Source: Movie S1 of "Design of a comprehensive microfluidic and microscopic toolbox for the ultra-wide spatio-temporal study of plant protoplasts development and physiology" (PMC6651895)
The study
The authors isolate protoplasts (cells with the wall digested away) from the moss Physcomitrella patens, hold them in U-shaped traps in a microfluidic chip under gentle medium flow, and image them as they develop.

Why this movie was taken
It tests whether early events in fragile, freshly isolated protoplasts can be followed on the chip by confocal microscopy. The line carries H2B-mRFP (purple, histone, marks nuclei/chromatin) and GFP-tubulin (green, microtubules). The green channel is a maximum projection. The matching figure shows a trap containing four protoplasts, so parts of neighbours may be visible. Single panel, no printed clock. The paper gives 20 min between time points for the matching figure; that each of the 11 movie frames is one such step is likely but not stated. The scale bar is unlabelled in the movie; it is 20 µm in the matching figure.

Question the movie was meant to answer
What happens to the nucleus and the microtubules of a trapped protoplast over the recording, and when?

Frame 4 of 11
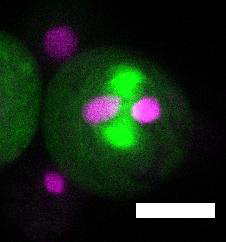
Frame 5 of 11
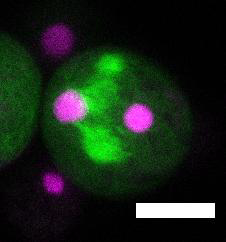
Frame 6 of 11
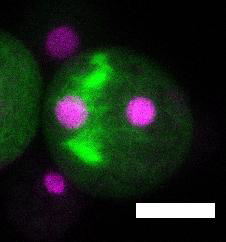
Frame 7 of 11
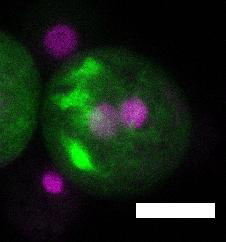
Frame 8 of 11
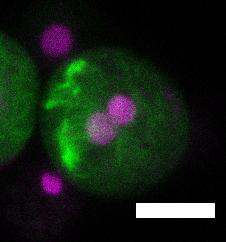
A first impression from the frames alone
Phragmoplast sweeps along the division axis instead of only widening in its plane. Seen: the tubulin array shifts toward the neighbour at each step, roughly 14 µm in total between frames 4 and 9, while its span hardly changes after frame 5 (27-28 µm). From frame 7 the nuclei go the opposite way, so array and nuclei are uncoupled. Known: a standard phragmoplast grows outward within the plane of the plate, guiding vesicles at its rim. Inference: the rim may be building a deeply bowed, cup-like plate that closes around a small neighbour-side compartment, or the array has detached and is drifting to the cortex in a failing cytokinesis. These predict different cells (one nucleus inside the cup versus a binucleate cell).

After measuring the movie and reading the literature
Moss cell's wall-building array sweeps sideways while dividing
In the one moss cell filmed dividing, the microtubule machine that builds the new wall slides about 11-14 µm toward one side instead of only widening; wall stain in what appears to be the same cell rises where the slide began but largely not where it ended, so whether the new wall is curved, tilted or incomplete stays open.

A single moss protoplast divides in a trap while microtubules and chromatin are filmed. The phragmoplast, the array that builds the new wall, moves along the division axis: its centroid shifts 10.6-13.6 µm toward the neighbour between frames 4 and 9, depending on threshold, while its height stays at 27-28 µm from frame 5 to 8. Cell edges and landmark nuclei stay within about 1 µm, so this is not drift. That is 1 of 1 divisions filmed; no other movie tests recurrence. One correction: the nuclei do not both retreat from the array. They converge, from 17 to about 6 µm, mainly because the neighbour-side nucleus jumps back.

The reader proposed a cup-shaped plate or a detached array. The deciding test, plate shape in 3D, cannot be run on projections. The second movie, which the caption indicates shows the same cell with a wall stain, gives a partial test. I matched the two clocks by frame-to-frame jitter: S1 frame 1 falls at S2 frame 19 (rms 0.92 px, shuffles 0.0005), first in 11 of 11 leave-one-out runs, though only x jitter is informative.

The result is mixed. Against the cup: stain does not fill in the order of the sweep once position is held fixed (partial correlation -0.50), and sites reached by the array at frames 7-9 show little or no pulse, with 37%, 41% and 20% of pixels not rising. For it: at the frame 4 mid-cell site staining turns up at S2 frame 22, exactly S1 frame 4, with slope rising sixfold; sites under the array at frames 4-6 roughly double to quadruple their rate, and the signal stays at mid-cell with an edge concave toward the neighbour. The excess in the swept zone beats 23 of 23 rotated masks, but only narrowly.

So wall signal probably begins where the phragmoplast began, and what happens during the last part of the sweep is unknown. A bowed plate leads at about 45%; a tilted flat plate (25%), a partial plate with a detached array (18%), and unrelated surface wall or a wrong clock (12%) remain. Cause and mechanism are untested.

The paper prints these frames through 140 min (Fig. 4b) but describes only spindle and nuclear division, calling the division asymmetric. The nearest opened work is the moss TPX2 mutant whose spindle moves before cytokinesis; here the phragmoplast itself moves. I rate this a new case of a known kind, one cell. A z-stack with a membrane dye would settle it.

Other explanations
(1) Flat plate expanding in a tilted plane, one side first, about 25%. For: nuclei rotate and one dims, so the axis may leave the image plane. Against: fixed cell outline, upper and lower limbs move together, concave stain margin. Not excluded without z.
(2) Partial plate at mid-cell, then the array detaches and drifts to the cortex (failing or incomplete cytokinesis), about 18%, raised. For: stain pulse only where the array was at f4-f6, little at f7-f9 sites; nuclei end touching; the paper says long-imaged protoplasts do not grow. Against: local stain rise at mid-cell; touching nuclei can also flank a new plate (established knowledge); dye may not reach a late plate.
(3) The stain is outer wall on the upper or lower cell face, or the clock match is chance, about 12%. For: the mid-cell band lies beside an older bright patch; the excess in the swept zone (2.57 per frame) tops 23 of 23 rotated masks but the nearest are 2.50 and 2.40, so localisation is weak. The sweep would then remain unexplained.
(4) Stage drift, cell movement, saturation: rejected.

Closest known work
Nearest opened: PMC9072379 (passages read). Physcomitrella TPX2 mutant whose metaphase spindle moves over 5 µm before the phragmoplast forms. Same: moving division apparatus in a moss asymmetric division. Differs: that movement precedes cytokinesis; here the phragmoplast itself moves, in a protoplast. What is left as new: one measured phragmoplast sweep of 11-14 µm in a regenerating protoplast.
PMC4171706 (passages read): myosin VIII guides moss phragmoplast expansion to the cortical site; mispositioned plates in mutants, no protoplast sweep in the passages read.
PMC6433463 (passages read): moss cytokinesis failure after kinetochore knock-down, no plate forms; bears on the failure rival.
PMC3335808 (passages read): 85% of moss protoplasts divide asymmetrically by 72 h; no microtubule imaging in the passages read.
PMC11234383 (abstract only): maize phragmoplasts reaching aberrant cortical sites.
Hemispherical plates at pollen mitosis I are from memory; the search returned no such paper.

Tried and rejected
Drift, cell translation and threshold as causes of the sweep. Deposition in the order of the sweep: withdrawn, partial correlation -0.50 with x held fixed, although rotated maps reach 0.30 in 0 of 23. Other S1/S2 offsets: 11 has x-step r 0.89 but rms 1.70; the outline registration has rms 1.03 at offset 19 and 1.06 at 18 with damped amplitudes, and x-step r 0.95 at 18; y jitter alone prefers 15. Break-points match the division clearly only at the mid-cell spot; others scatter: lower-left f19, upper f30, right disc f15, left lens f24, neighbour f25. The left lens, crossed by the array, brightens little (1.1 per frame). Unswept left/other pixels also rise a little (2.03 to 2.45). First S2 registration failed on an indexing error, rerun in a check. Nuclear geometry could not decide plate sides.

